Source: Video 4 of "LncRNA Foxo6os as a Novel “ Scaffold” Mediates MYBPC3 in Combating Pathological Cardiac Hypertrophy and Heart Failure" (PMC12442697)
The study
The authors raise or lower Foxo6os in mouse hearts and in cultured cardiomyocytes, and test what it does in models of cardiac hypertrophy and heart failure. In culture, hypertrophy is modelled with angiotensin II (Ang II, 10 nM, 48 h).

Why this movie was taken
It is one of four calcium recordings of spontaneously beating primary cardiomyocytes from 1-day-old C57BL/6J mice. The text cites Videos 3 and 4 together for the Foxo6os overexpression experiment under Ang II; this one is probably the Foxo6os-plasmid dish and Video 3 its control, but the file has no label, so the exact condition is unsure. Orange is Rhod-2, a calcium dye (brighter when calcium rises); the methods describe it as reporting mitochondrial calcium. Single panel, Cytation C10 confocal microscope. Recordings are described as about 10 s long; no clock is printed and the frame interval is not given. Scale bar 200 µm.

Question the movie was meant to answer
How does the calcium signal in these cells behave over time, and how does it compare between conditions?

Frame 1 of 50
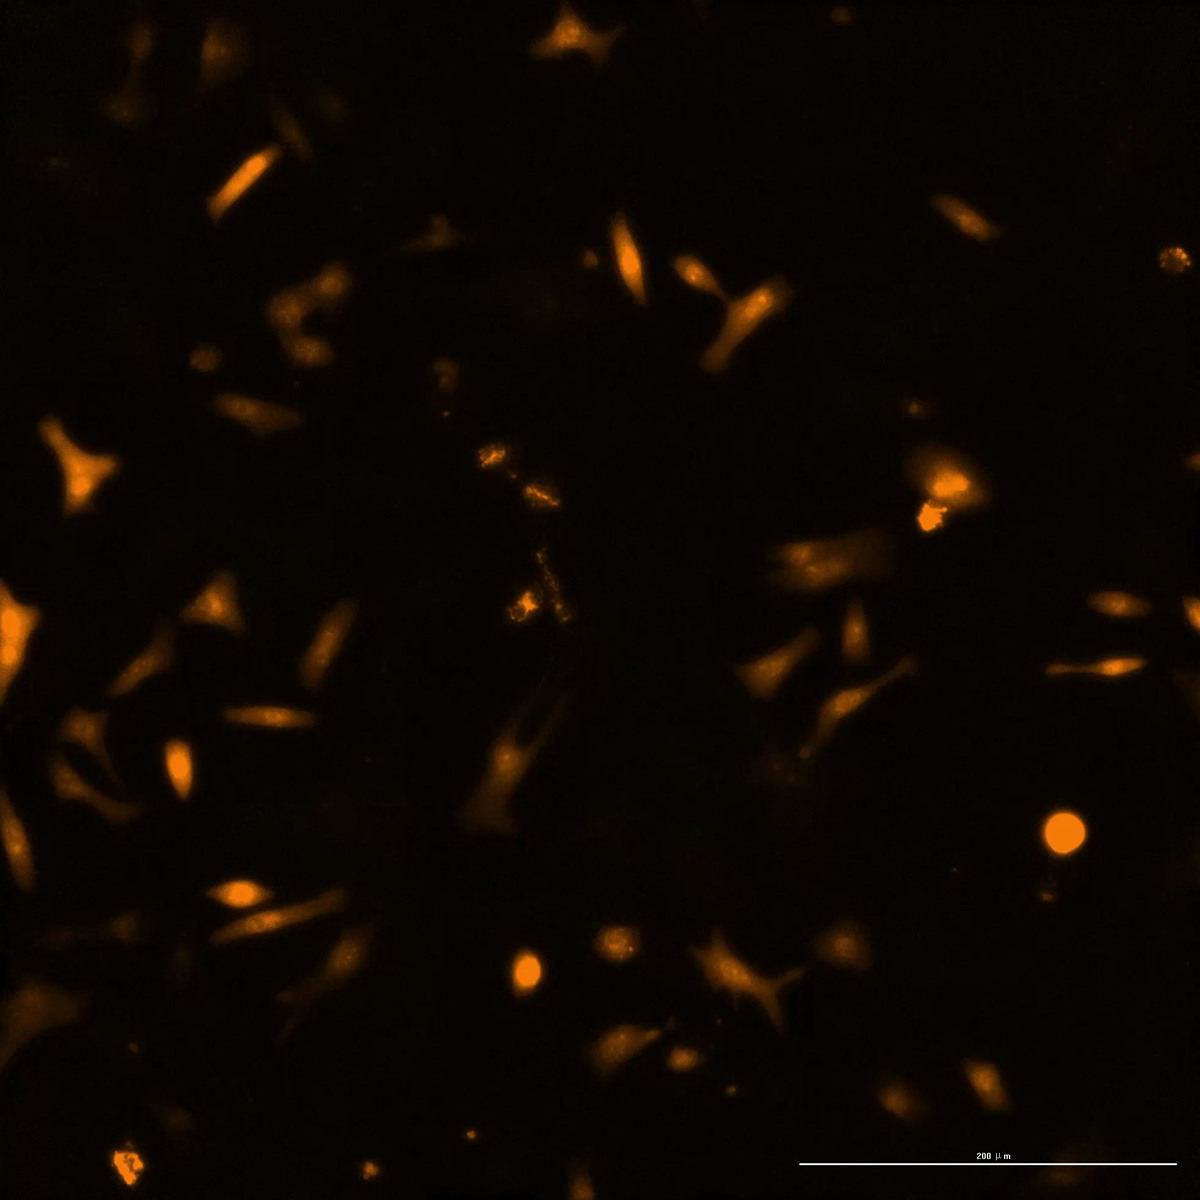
These are neonatal mouse ventricular-type heart cells, or at least dissociated heart cells, that generate their own beat. In cardiomyocytes generally, each spontaneous depolarisation opens L-type calcium channels, and the entering calcium triggers ryanodine receptors to release far more from the sarcoplasmic reticulum. Myofilaments contract, then SERCA and the sodium-calcium exchanger clear the cytosol, while mitochondria take up a share through the uniporter and match ATP supply to work. Ang II, through AT1 receptors, Gq and IP3, is known to disturb this handling and drive hypertrophic signalling; the experiment asks whether Foxo6os changes it.

The culture is sparse: most spindle-shaped or branched cells, roughly 30–60 µm long, lie apart, with only a few touching. With so few possible gap-junction contacts, most would probably pace themselves rather than beat as a sheet. Rhod-2 fills many cell bodies diffusely, often including a bright central region that is probably the nucleus, so the signal here likely mixes cytosolic and mitochondrial calcium. Brightness differs widely between neighbours, which could mean different beat phases, resting calcium, dye loading or thickness. A saturated round cell and several granular clumps are probably dying, calcium-overloaded cells or their remnants. One frame cannot show who is beating.

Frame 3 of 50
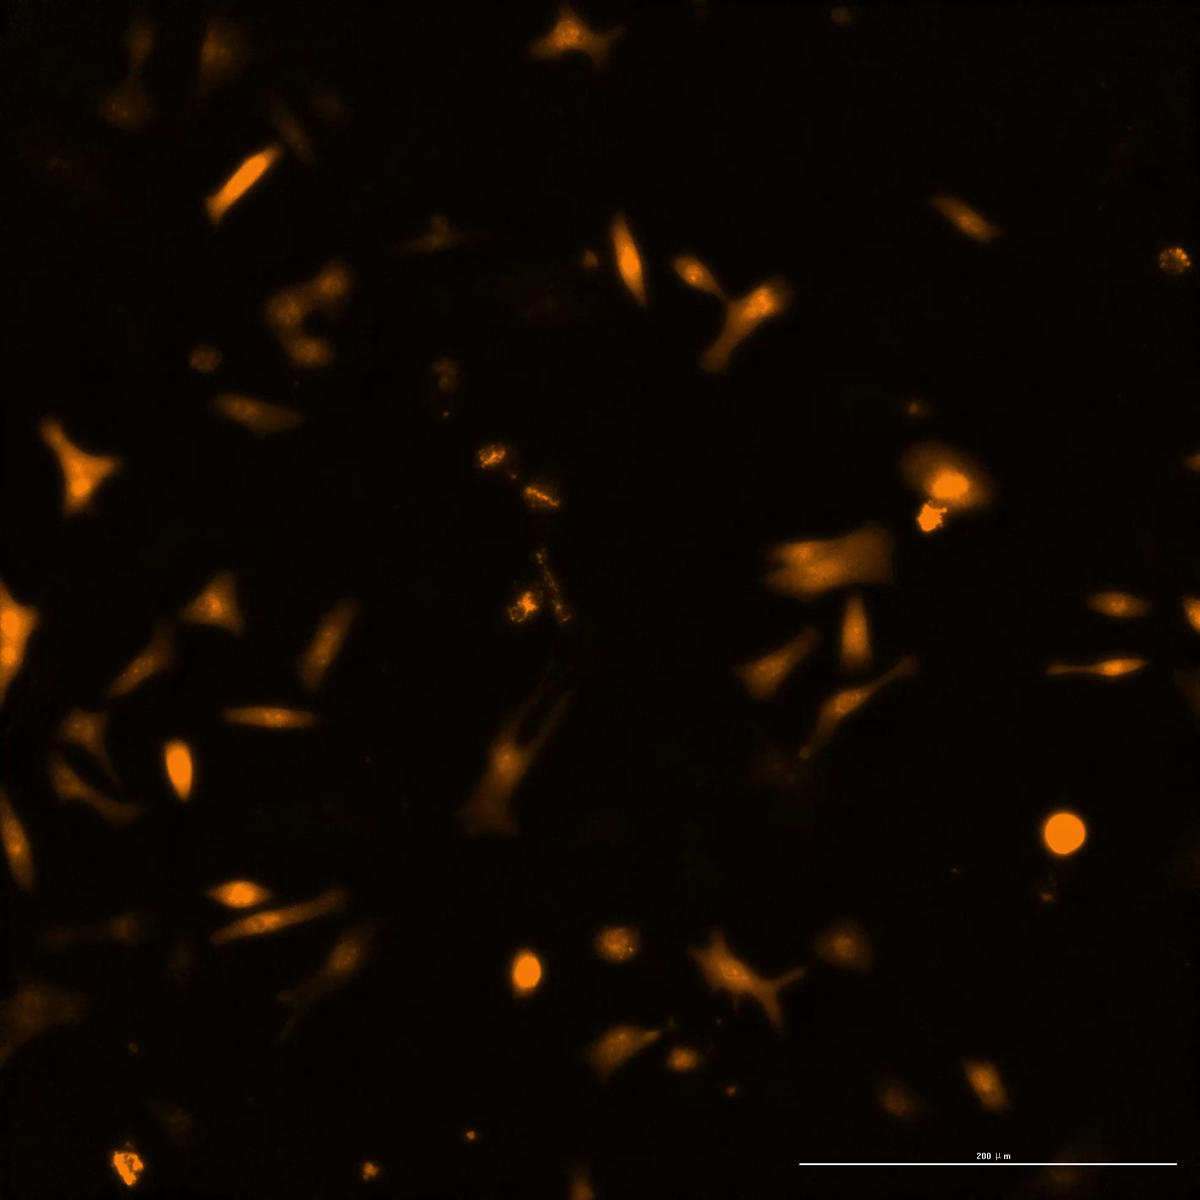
A few cells fire a calcium transient here, while most of the culture stays quiet. Between two consecutive frames, Rhod-2 rises throughout the broad cell, in the short spindle just below it, and in the spread cell beside the bright clump. If 50 frames span about 10 s, that is a rise within roughly 0.2 s. Such a fast, cell-wide jump, with no visible wavefront, fits an action potential triggering sarcoplasmic reticulum release at many sites at once, and suggests that cytosolic calcium contributes strongly to the signal.

These three cells rise in the same frame, so they may be electrically coupled through contacts or thin, poorly loaded processes, though one coincidence cannot prove it. A separate oval cell brightens one frame earlier, and a distant rod-shaped cell also brightens, suggesting more than one pacemaker. The two spindles adjacent to the firing group hold steady; they could be quiescent myocytes, cells between beats, or fibroblasts. The round cell and granular clumps also show no transient.

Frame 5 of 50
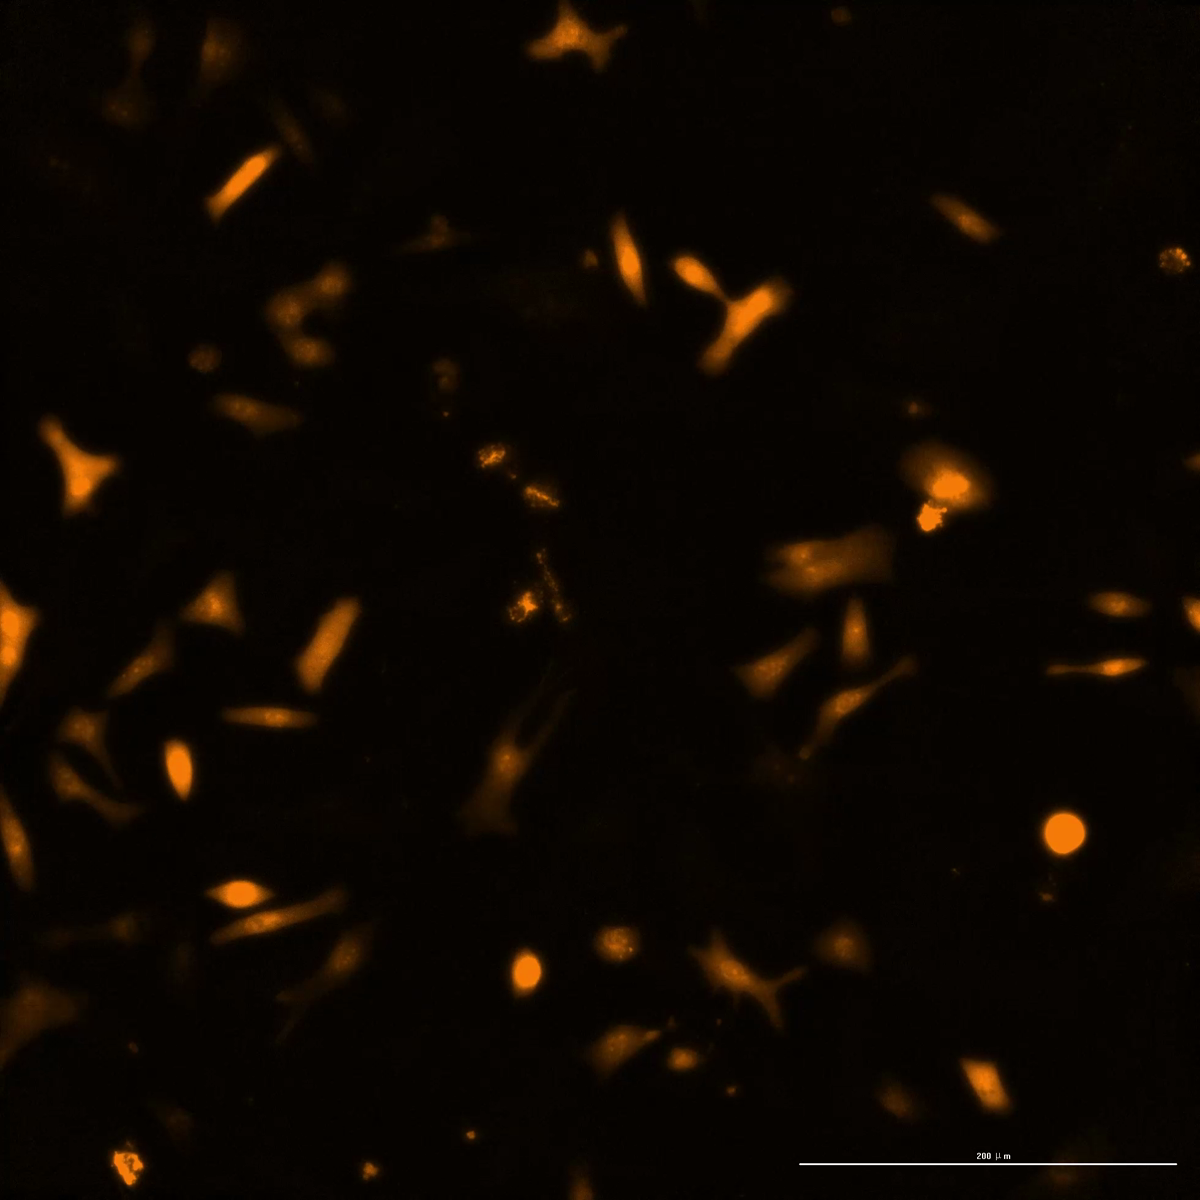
Transients now pass through other cells while the first group begins to recover, so the culture fires as scattered cells and pairs. The teardrop cell and the elongated cell it touches both jump in Rhod-2 at frame 4 and begin to dim by frame 5. Their shared timing and visible contact make gap-junction coupling the likeliest explanation. The small rod-shaped cell near the scale bar keeps brightening through frame 5, when an isolated spindle and the branched cell at the upper edge also fire. The star-shaped cell near the left edge, which rose slightly at frame 2 and fell back, rises again at frame 5. That is a first sign of repeated beating, about 0.6 s apart if frames are about 0.2 s.

The broad cell and the spindle below it lose only about half of their rise in two frames. Slower decline than upstroke fits SERCA and sodium-calcium exchange clearing cytosolic calcium. Firing cells fill almost evenly, hiding their brighter centres; as the broad cell dims, two rounded bodies, roughly 5–10 µm across, stand out again. They are too large to be single mitochondria, so they are probably nuclei or nucleoli, or dye held in a compartment. Many neighbours still show no transient.

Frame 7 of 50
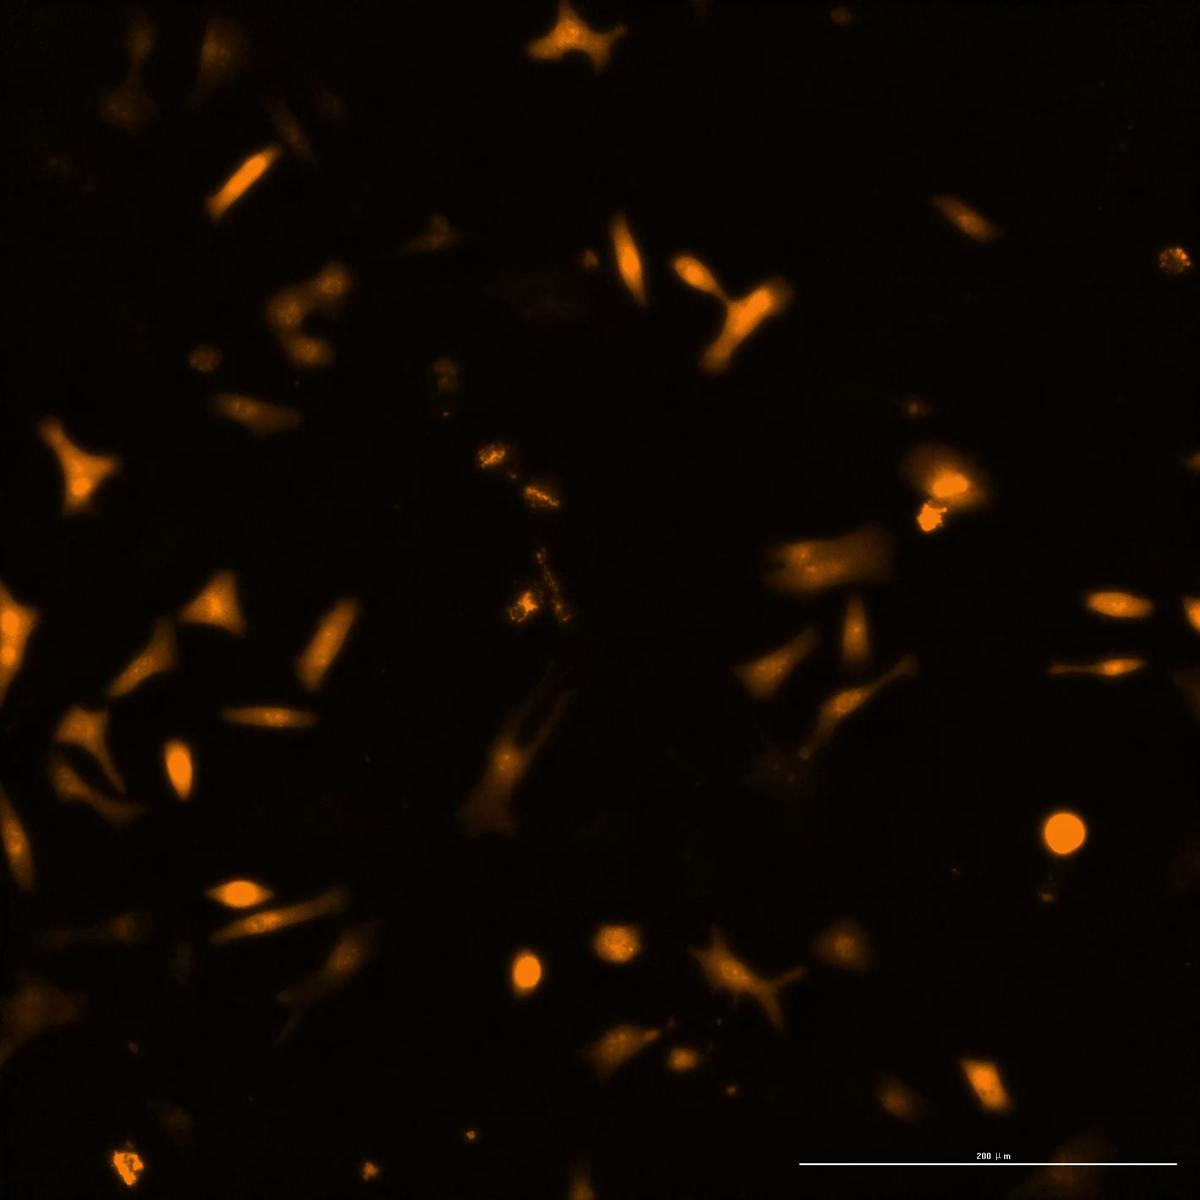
The culture now contains two behaviours: some cells repeat small, brief beats, while others make a first large rise. The branched cell near the lower edge and the large cell with long processes rise at frame 3, recover, and rise again at frame 6. The compact spindle beside the long rod peaks at frames 4 and 6. Short, complete cycles like these, about 0.4–0.6 s apart at the assumed 0.2 s per frame, look like spontaneous beating.

At frame 7 Rhod-2 jumps in three neighbours, the triangular cell, the short spindle at its corner and the branched cell just below, all within one frame. They nearly touch end to end, so a gap-junction-coupled cluster with one pacemaker is likely. The curved cell beside the branched one does not jump, so proximity alone does not recruit a cell; it may be uncoupled, refractory or a fibroblast.

An oval cell hundreds of micrometres away, already rising at frame 6, and a rounded, speckled cell also jump at frame 7. With no visible link to the cluster, they show that independent cells can coincide, which weakens timing alone as proof of coupling. The rod-shaped cell beside the cluster dims over two frames and its rounded inner bodies, probably nuclei, re-emerge.

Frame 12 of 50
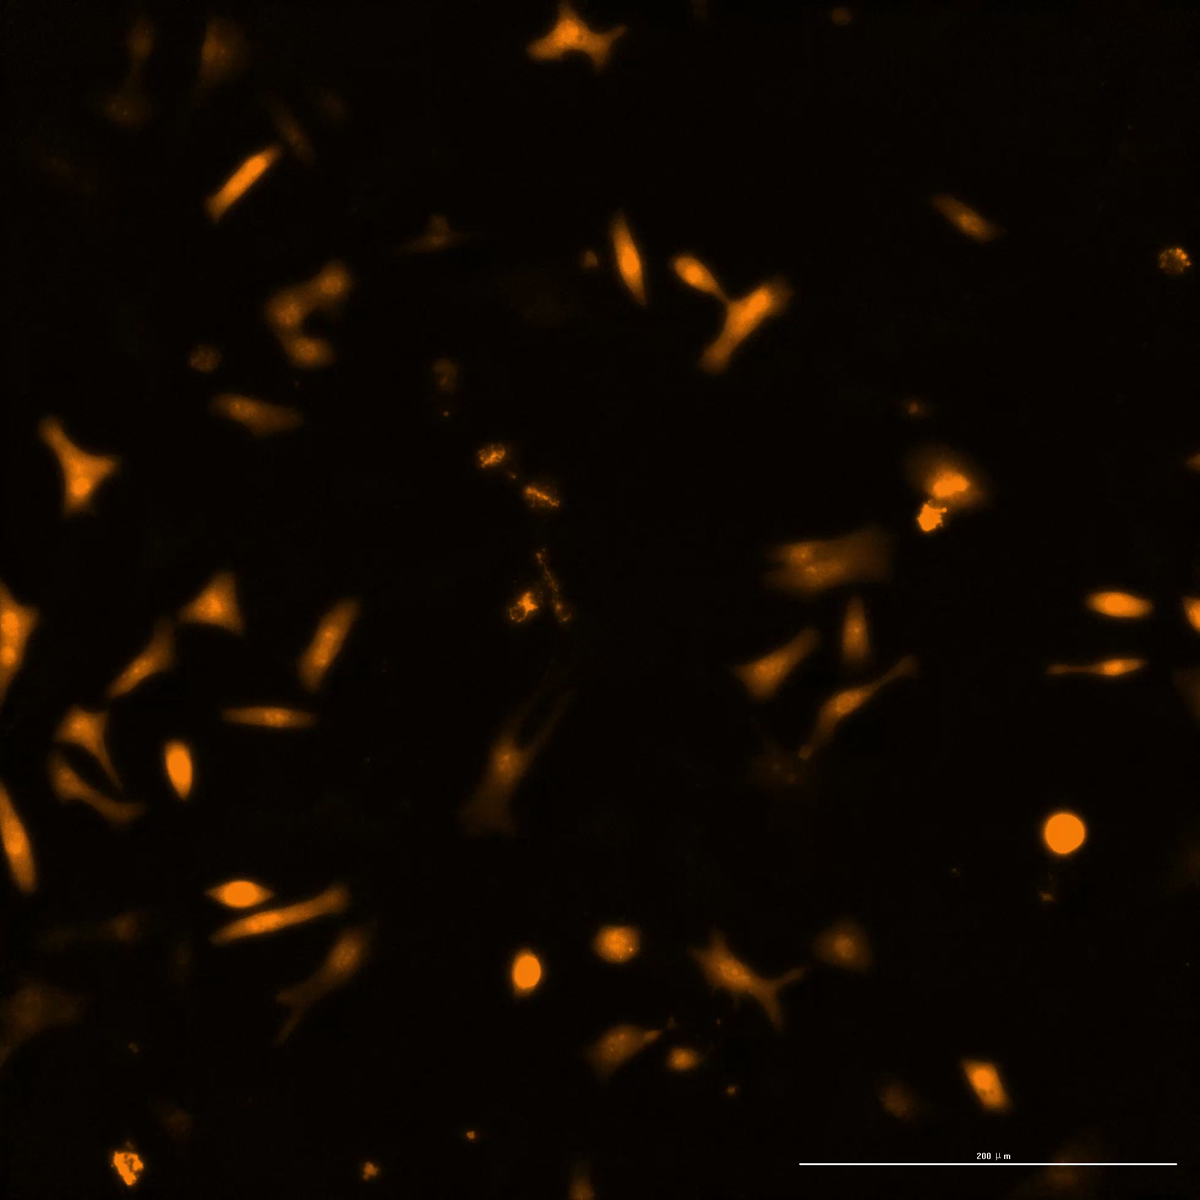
The culture keeps firing cell by cell, and several cells now repeat. At frame 10 Rhod-2 jumps along the full length of the long rod-shaped cell, then falls only partway by frame 12, again a fast release with slower clearance. The branched cell just below it rises one frame earlier, at frame 9, so tight coupling between the two is doubtful. At frame 12 the spindle at the edge of the field fires while the long rod is already recovering.

The curved cell that ignored its branched neighbour at frame 7 brightens modestly at frame 9. A delay of two frames, about 0.4 s at the assumed rate, is too long for tight gap-junction coupling, and this slow, modest rise could come from a myocyte or a fibroblast.

The compact spindle beside the long rod is not quiescent: its rim peaks again at frames 8 and 11, while near-saturated signal hides the change in its centre. The branched cell near the lower edge repeats at frames 9 and 12, its third and fourth beats about three frames apart. That is near 100 beats per minute if frames are about 0.2 s. The triangular cell's cluster dims together at frames 11 and 12, as if its first transient is ending.

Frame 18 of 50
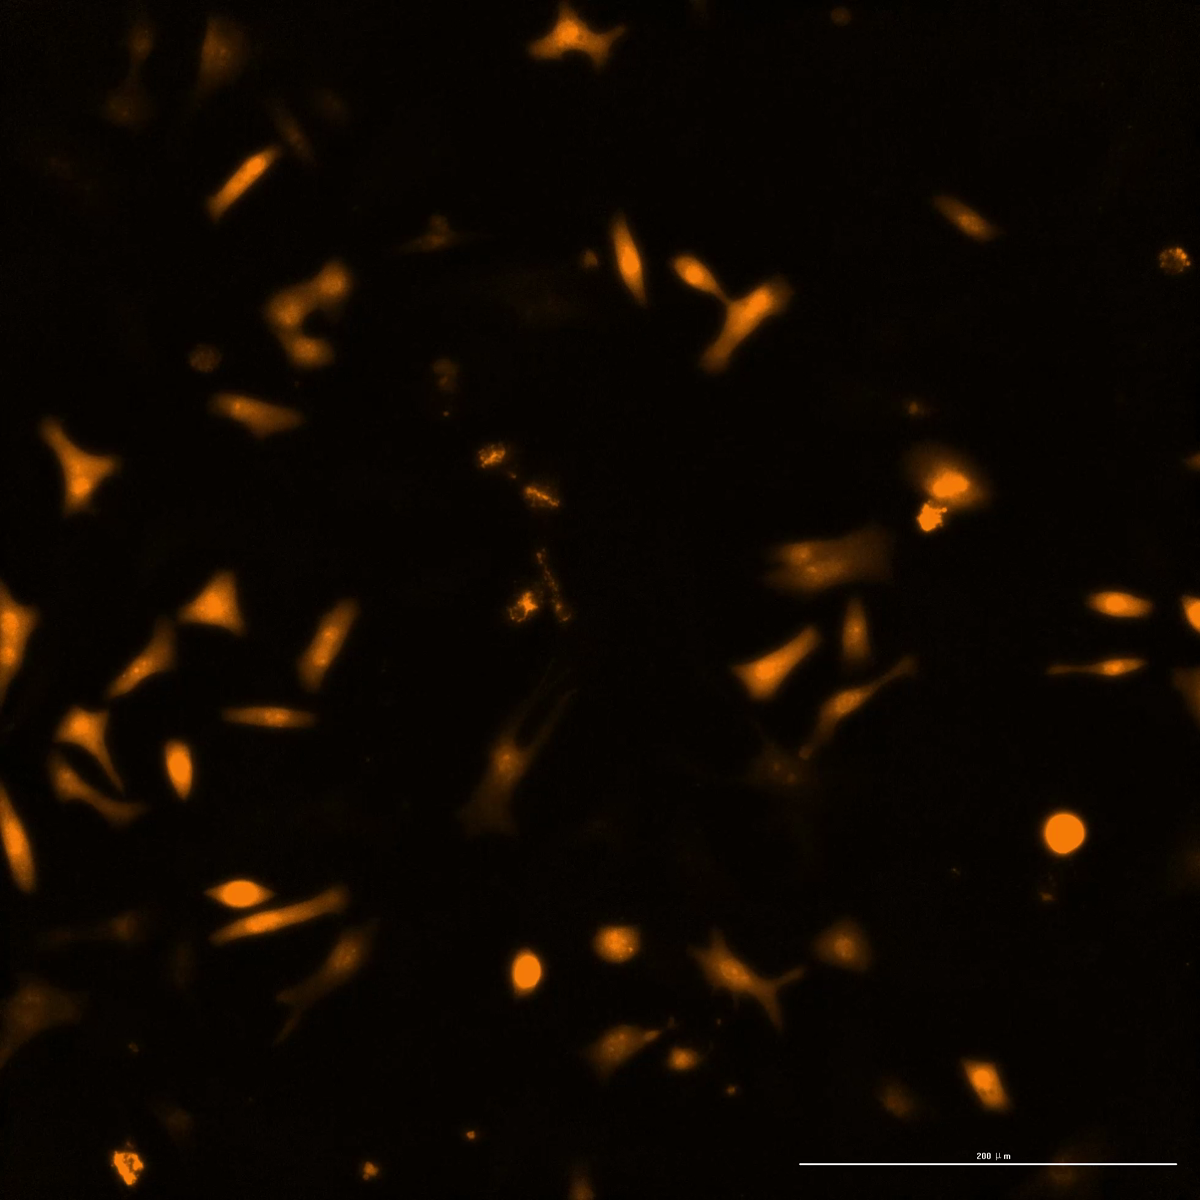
The triangular cell, the short spindle at its corner and the branched cell below beat again together, at frame 13 and more weakly at frame 18. With frame 7, that makes three joint rises five or six frames apart, about 1.0–1.2 s at the assumed rate. Repeated agreement makes gap-junction coupling to one pacemaker much more likely than the single coincidence did. Each beat adds less Rhod-2 than the last, because the cells no longer return to their starting level.

The wedge-shaped cell beside the first firing group was climbing slowly before it jumped at frame 14, and at frame 18 it remains near its peak at about twice its starting level. Such a climb and plateau are unlike a brief beat: calcium entry or leak exceeding SERCA and exchanger clearance could produce them, and so could release from IP3 receptors. Because fibroblasts can also raise calcium, this rise does not prove it is a myocyte. The spread cell by the bright clump also rises at frame 14, its third rise after frames 3 and 9.

The broad cell and short spindle do not fire with the wedge cell, so it is probably not coupled to them. The round cell and granular clumps remain unresponsive. Small rhythmic cells are still beating, but more weakly.

